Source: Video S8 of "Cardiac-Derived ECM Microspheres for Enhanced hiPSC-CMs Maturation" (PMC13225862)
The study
The authors make porous microspheres from decellularized pig heart matrix by electrospraying, with glutaraldehyde crosslinking (mean diameter about 210 to 233 µm before cells are added, depending on matrix concentration). They seed them with cardiomyocytes differentiated from human induced pluripotent stem cells and examine the cells over short and long culture, up to 8 months.

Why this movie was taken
It is one of eight brightfield videos (S4 to S11), one every 30 days from day 30 to day 240, used to follow the contractile behaviour of the cells on the microspheres. This one is day 150. No drug or electrical pacing is described. There is one panel and no fluorescent marker; the line carries the calcium sensor GCaMP, but it is not imaged here. Methods give a temperature-controlled stage and recording at 100 frames per second, but the playback speed of this file is not stated and no clock is printed. Scale bar 200 µm.

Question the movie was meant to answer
At this culture age, is there any movement of the cells and microspheres, and if so where, how often, how regular, and how coordinated across the field?

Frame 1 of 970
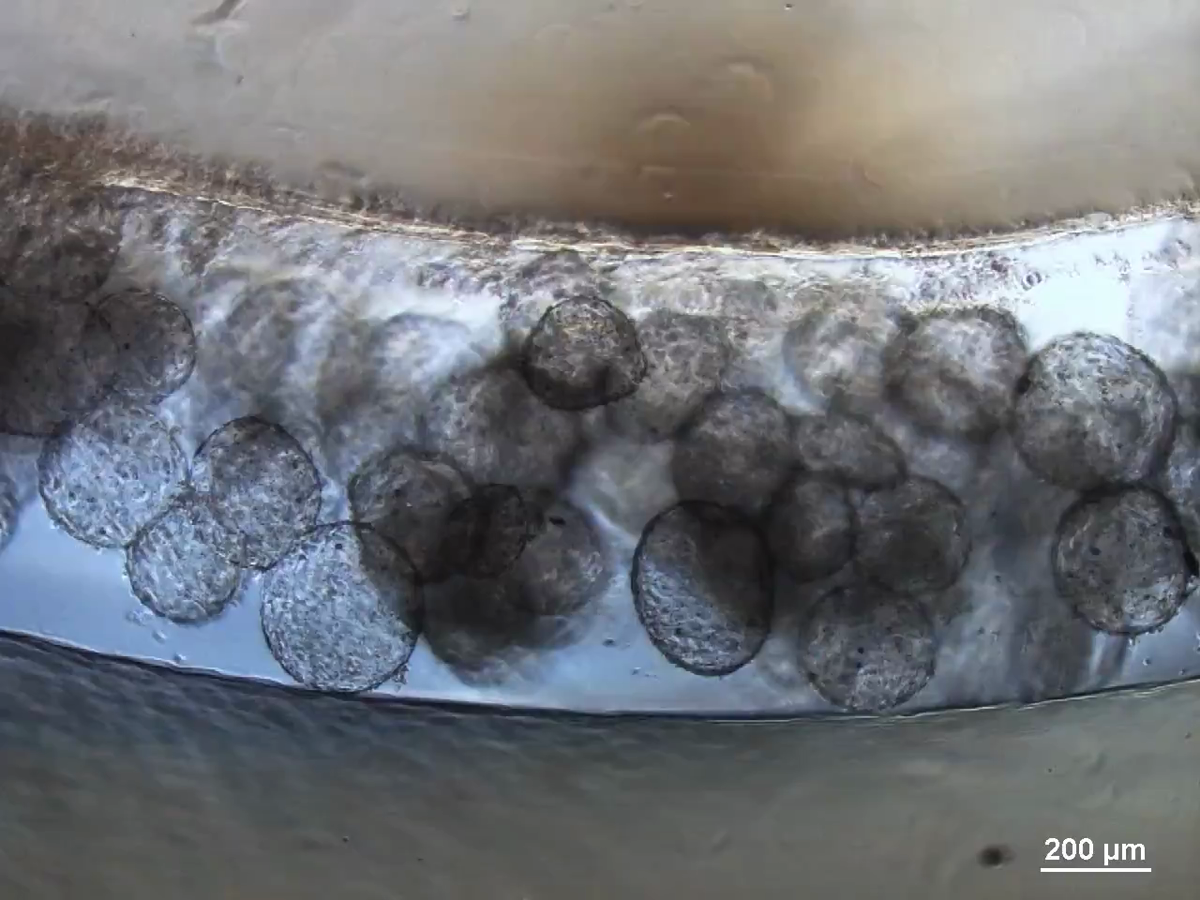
This is a heart-muscle tissue built on a scaffold: cardiomyocytes derived from human iPS cells attached to porous, crosslinked beads of decellularized pig heart matrix, now 150 days in culture. Such cells typically fire on their own. Membrane depolarization lets calcium in, the sarcoplasmic reticulum releases more, and the myofilaments shorten, then relax as calcium is pumped away. Because the cells grip the matrix, each contraction should tug on the bead, and gap junctions between touching cells could carry the beat from one bead to the next. With no pacing or drug described, any rhythm would have to be the cells' own.

The microspheres are intact and crowded together, mostly about 200 to 300 µm across, with rough, granular surfaces and dark rims that probably combine adherent cells with the light-scattering matrix. Many abut or overlap in several layers, and a hazy, textured mass, perhaps cells and deposited matrix, lies among and behind them. Overlap in projection does not prove that tissue joins them, so coupling is still open. Brightfield cannot separate cardiomyocytes from other cells here, and one still frame cannot show whether they are contracting or at rest. The test is whether beads shift rhythmically, and whether neighbours move together.

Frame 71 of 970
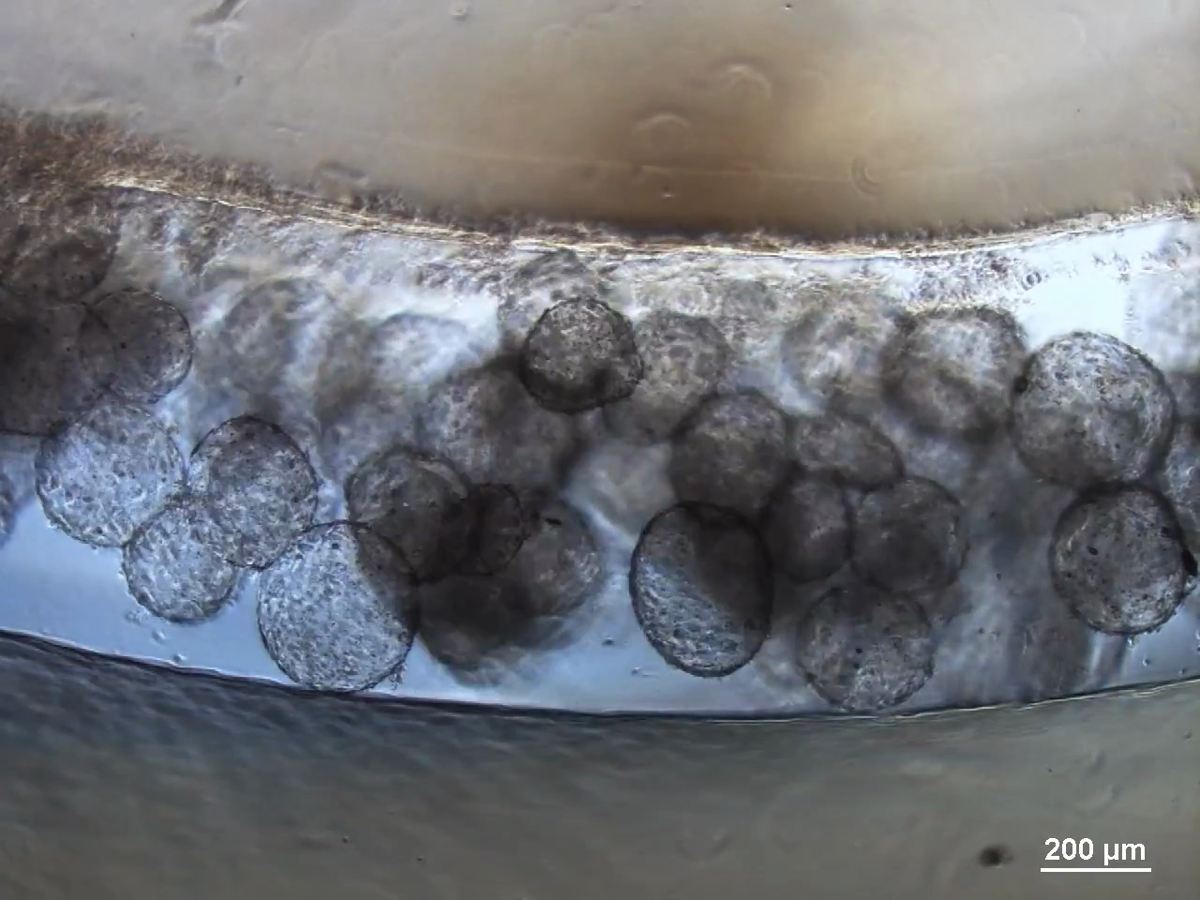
The cardiomyocytes of the central cluster are beating: three strong pulls shorten the tissue, near frames 16, 42 and 66, and each is followed by relaxation. In the third, the small dark bead near the upper edge of the cluster sits still through 63, is pulled to about 90 µm toward the lower beads by 65 to 67, and is nearly home at 69. The large oval bead swings about 63 µm the same way and its dark neighbour less, while a small bead in the lower cluster moves upward. The channel walls stay put, so this is not stage drift.

Bead outlines change little, so the force probably acts mainly through cells bridging the beads, swinging stiff matrix rather than squeezing it. That supports mechanical linkage, though some beads could be passively dragged. Beads still lie a few µm from their starting places at 71, fitting slow late relaxation.

The far-right pair contracts too, by about 10 to 15 µm. It follows the first central beat, coincides with the second, then fires alone near 62, about four frames before the centre, and hardly responds to the central beat at 66. The right side may therefore have its own pacemaker, with cells still refractory when the later beat arrives. Intervals near 25 frames suggest a rhythm, but regularity needs more cycles.

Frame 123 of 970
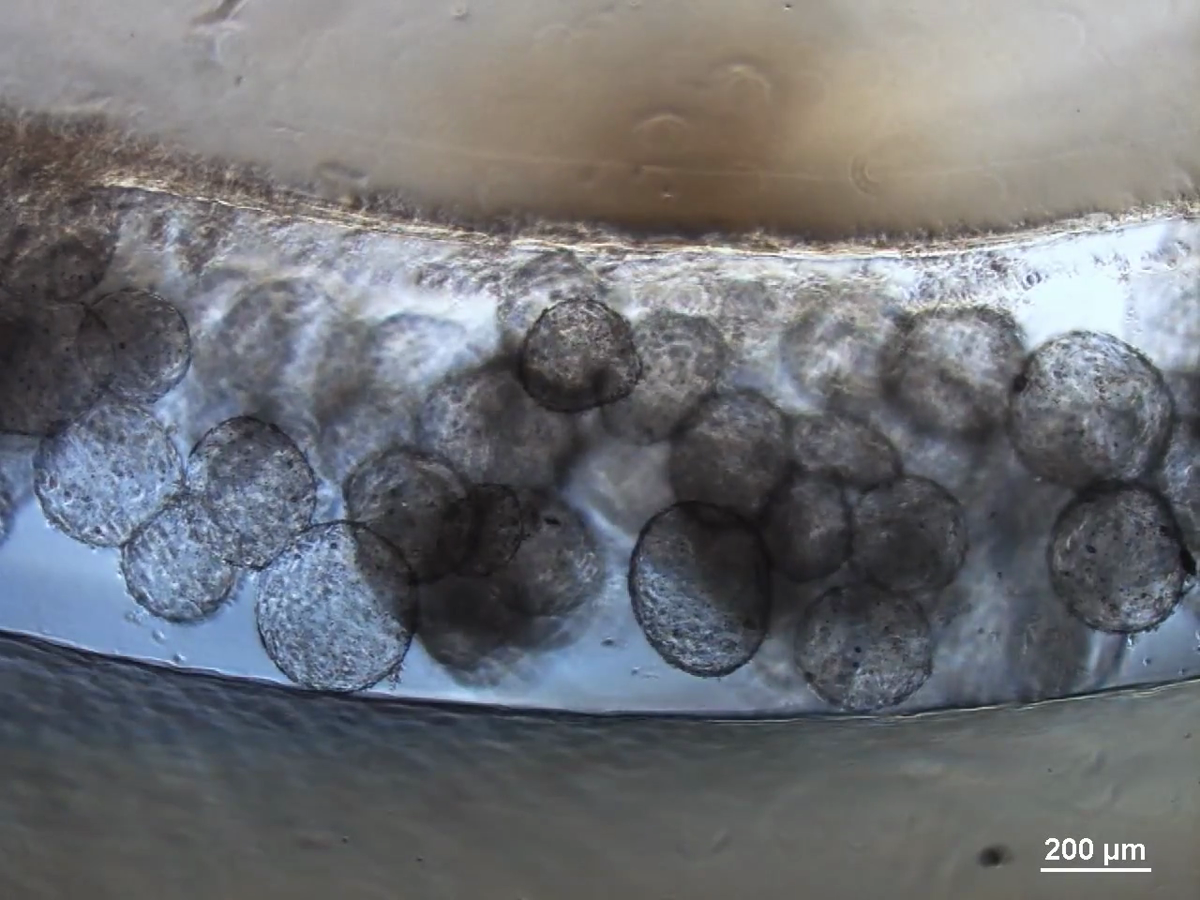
The central cardiomyocytes contract twice more, near frames 93 and 118, with the same stroke, which points to a repeating, self-generated beat. In the second, the small dark upper bead is at rest through 115, about 75 to 80 µm inward by 117, still over 40 µm out at 119 and home by 123. Shortening is therefore faster than relaxation, as expected when calcium release switches myofilaments on abruptly while calcium reuptake and elastic recoil undo the pull more gradually.

The large oval bead again swings in the same direction and the small lower-cluster bead moves up, so the central beads share one beat. The bead behind the upper one is uncovered and follows by only about 30 µm, so proximity alone does not guarantee tight linkage.

The far-right pair fires alone near 83, then again at 97, four frames after the centre, and weakly at 121, about three frames after it. It seems to run its own rhythm yet respond to the centre once recovered. Central intervals stay near 25 to 27 frames. At 100 frames per second that would be about 230 beats per minute, improbably fast for these cells, so the file is probably re-timed.

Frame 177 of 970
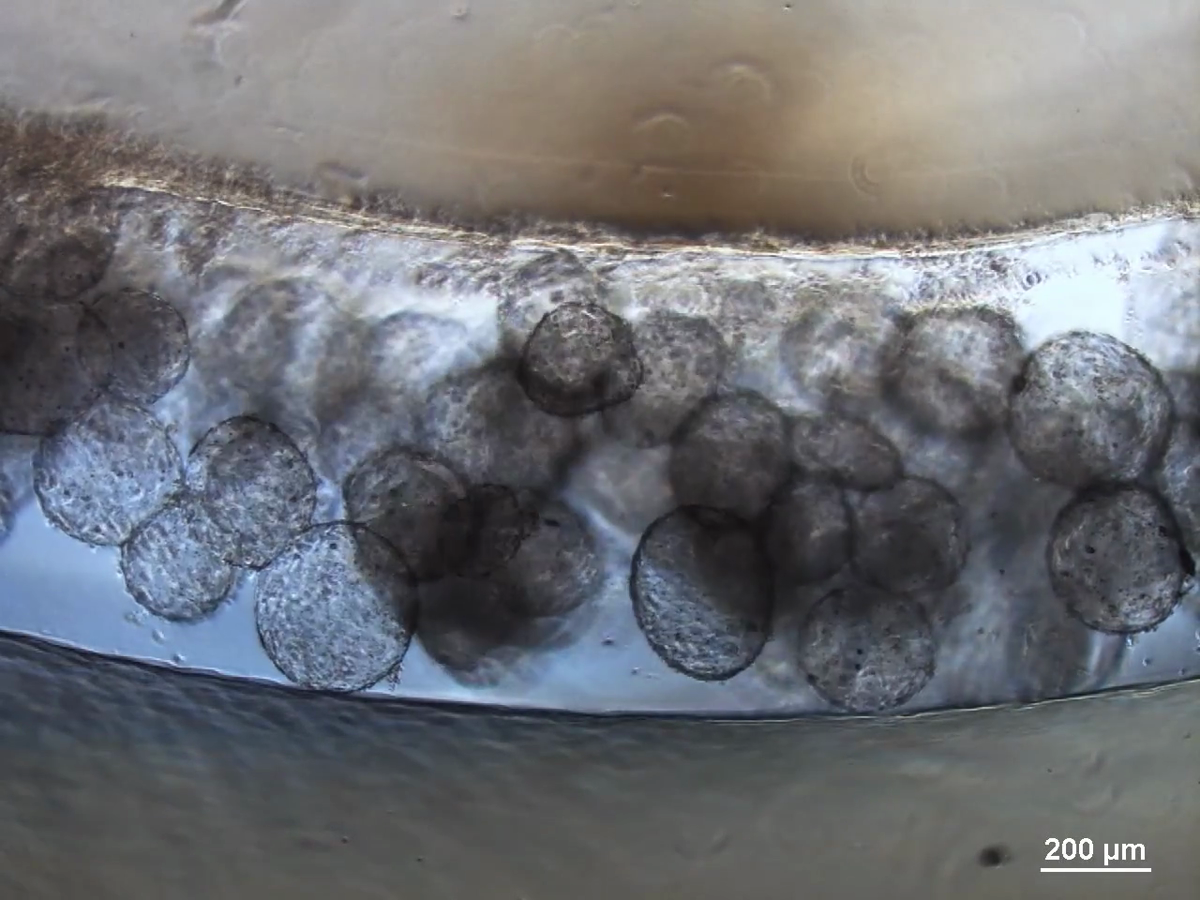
The cardiomyocytes of the centre and the far right each contract twice, near frame 147 and near 175. In the first, the central oval bead is already about 45 µm inward at 147 and back by 149, when the far-right pair is caught at its furthest, pulled roughly 12 to 15 µm inward. The right therefore follows the centre by two or three frames. Both right-hand beads rise by about 11 µm together, so that pair moves as a unit.

In the second beat the order changes. The lower right-hand bead starts to move at 171 and is about 7 µm inward at 173 while every central bead is still at rest; both regions then reach full stroke at 175, and the central beads are within about 10 µm of home at 177. The right side has evidently begun this beat on its own, because a passive tug could not precede the central pull.

Central intervals have lengthened slightly, to about 28 and 29 frames, a modest variation for spontaneous pacemaking, in which diastolic depolarization reaches threshold a little earlier or later each time.

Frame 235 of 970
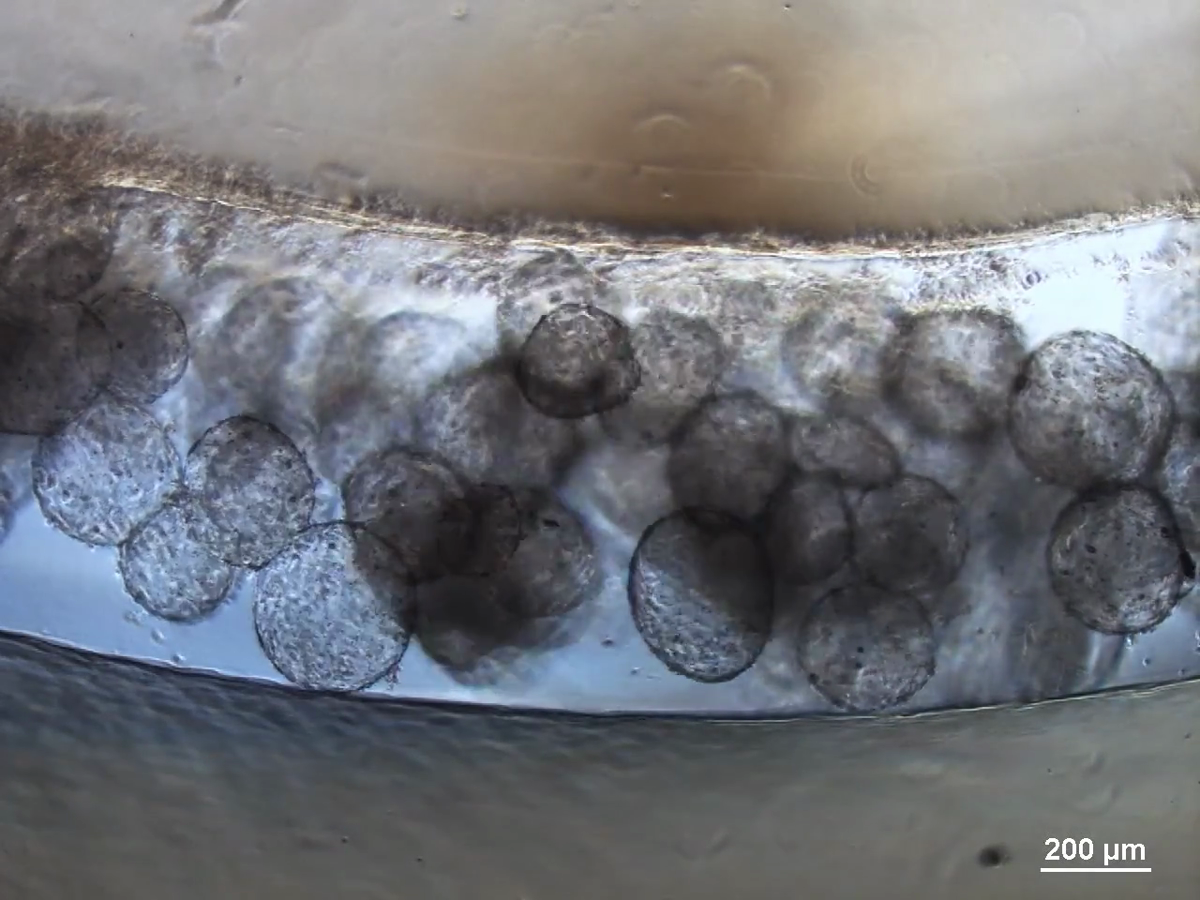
The two regions now run largely independently. The far-right cardiomyocytes fire alone near frames 199 and 223, 24 frames apart, pulling their beads about 10 to 14 µm, while the central beads are at rest. The centre fires later, near 205 and 233. Its beat at 205, about six frames after the right-hand one, moves the far-right pair by no more than about 2 µm. Passive tugging by the centre is therefore weak there, and the right-hand cells were probably still refractory.

In the last central beat the small upper bead stays home from 211 through 229, is about 45 µm inward at 231, reaches about 90 µm at 233 and is only about 10 to 15 µm out at 235. The large oval bead swings about 62 µm, so the same beads share an undiminished beat. The bead carrying a dark speck in the lower cluster is drawn about 20 µm with them, showing that the pull reaches that part of the tissue.

Central intervals are near 28 to 29 frames, with long quiet phases in which myofilaments stay relaxed until the next action potential. The right side, at 24, appears to have the faster pacemaker.

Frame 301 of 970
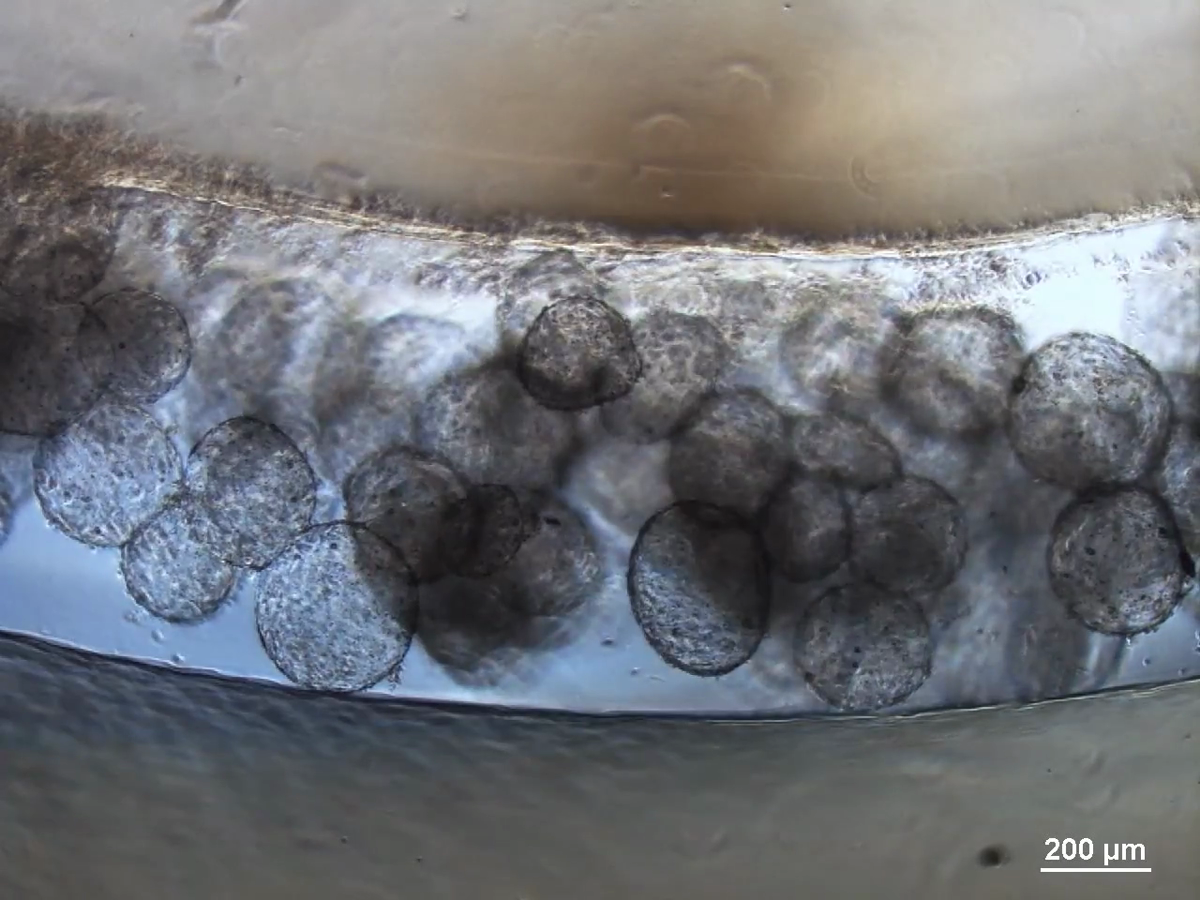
The centre now sets the pace for the far right. Right-hand cardiomyocytes contract at frame 237, about four frames after the central beat near 233, and again at 263 and 288, two to three frames after central beats near 260 and 286. This time they start no beats of their own, presumably because each central beat reaches them before their own pacemaker does. Conduction through cells between the beads is the likely route, though stretch could also trigger them.

The central beads again move together and relax fully. At 287 the small upper bead and the large oval bead are each about 25 to 30 µm inward and already returning. During shortening the upper bead is well over one and a half times as far out as the oval one, so the oval bead lags by about a frame, through later activation or slack and drag in its links.

Central intervals are about 27 and 26 frames. Elastic recovery restores nearly the same resting positions as calcium is cleared, but the beads now settle about 7 to 9 µm from where they began, more than the 2 to 3 µm shift of fixed marks on the channel.

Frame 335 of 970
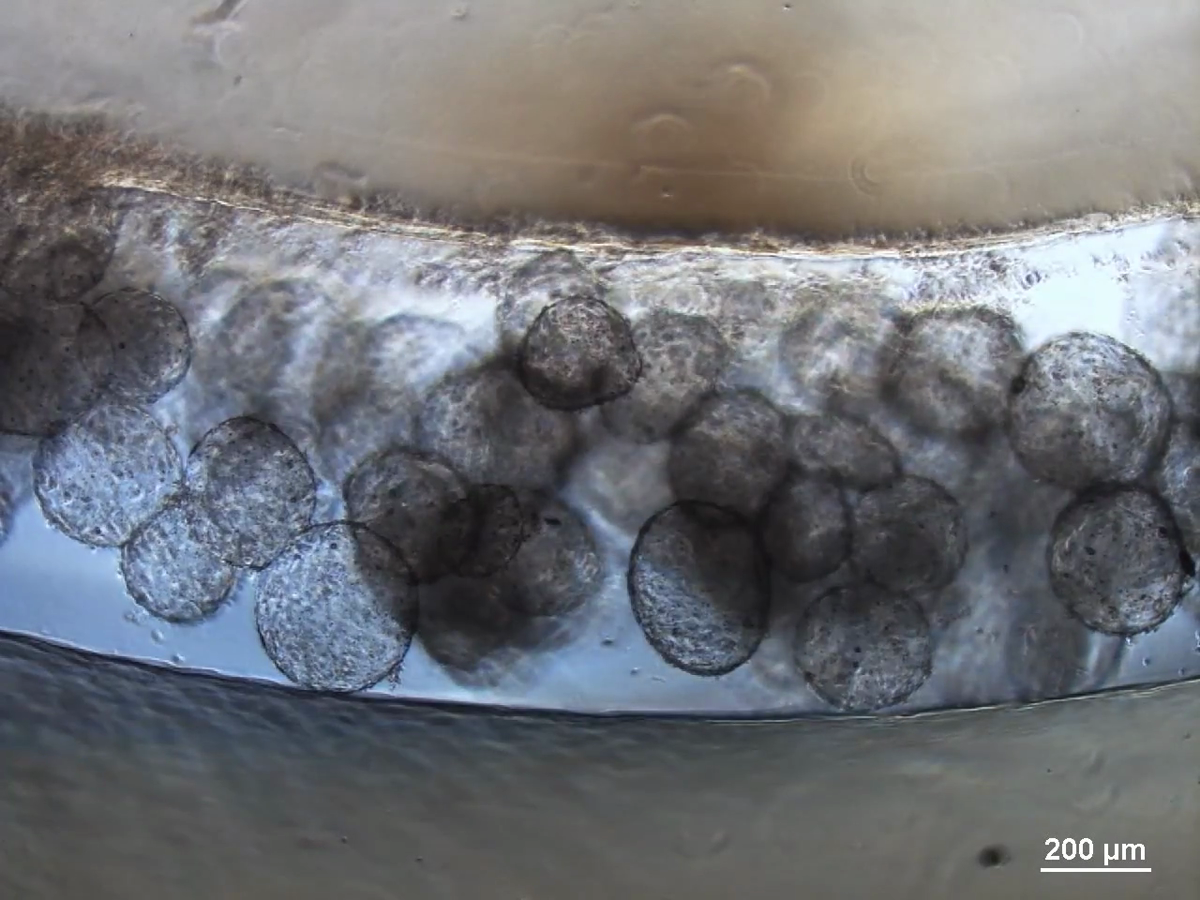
The central cardiomyocytes fire one full-strength beat near frame 315, and the far right follows within about two frames. The central beads are at rest at 313; at 315 the small upper bead is about 90 µm inward and the large oval bead about 63 µm, and by 317 both are within a few µm of home. Only then, at 317, is the far-right pair at its furthest, pulled roughly 10 to 14 µm toward the central cluster, and it is mostly back by 319.

Both right-hand beads rise by about the same amount, which strengthens the case that cells or matrix bind them. Their peak comes when the central pull has already collapsed, so they are not simply dragged by it; their own cells have probably been activated by the centre with a short conduction delay.

The central interval is about 29 frames. The right side again shows no beat of its own, so the two regions are coupled one to one here. All sampled tissue then rests through 335, with myofilaments relaxed between action potentials.

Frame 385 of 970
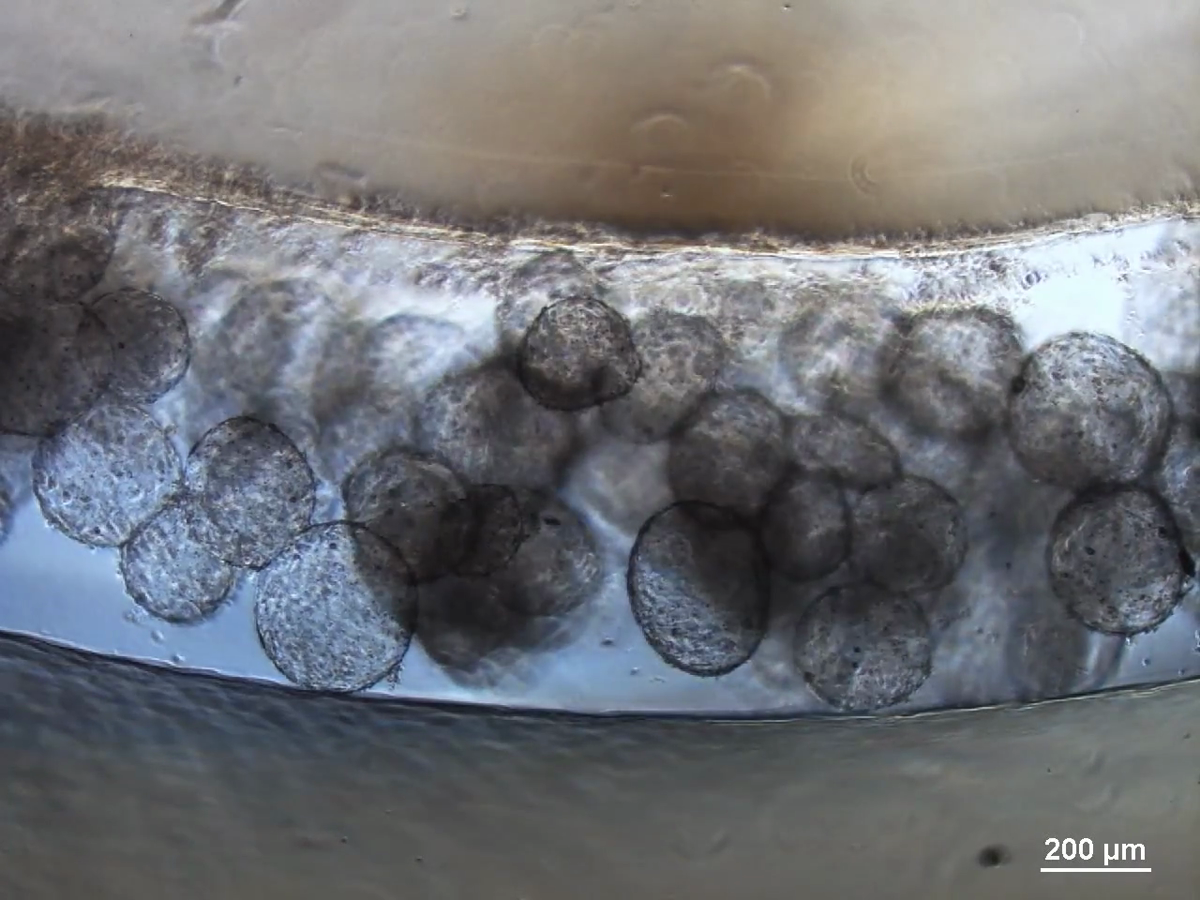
The central cardiomyocytes fire twice, near frames 343 and 370, and the far right follows each beat by about one and a half to two frames. The right-hand pull at 345 is its largest so far, above 20 µm. Coupling therefore remains one to one, with the centre leading.

In the second beat the small upper bead is at rest through 367, about 90 µm inward at 369, about 30 to 35 µm out at 371 and essentially home by 375. The large oval bead swings 64 µm and is still 27 µm displaced at 371, so 371 catches relaxation. The dark-speckled bead in the lower cluster is drawn roughly 25 µm at 369 and is already well on its way back at 371. The lower bead between the oval one and the far-right pair shifts about 20 µm toward that pair while the pair moves the other way, which suggests shortening tissue between them.

Central intervals are about 28 and 26 frames, a fairly regular rhythm. The whole stroke lasts about four to six frames, leaving myofilaments relaxed for most of each cycle, probably until pacemaking depolarization triggers the next calcium release.

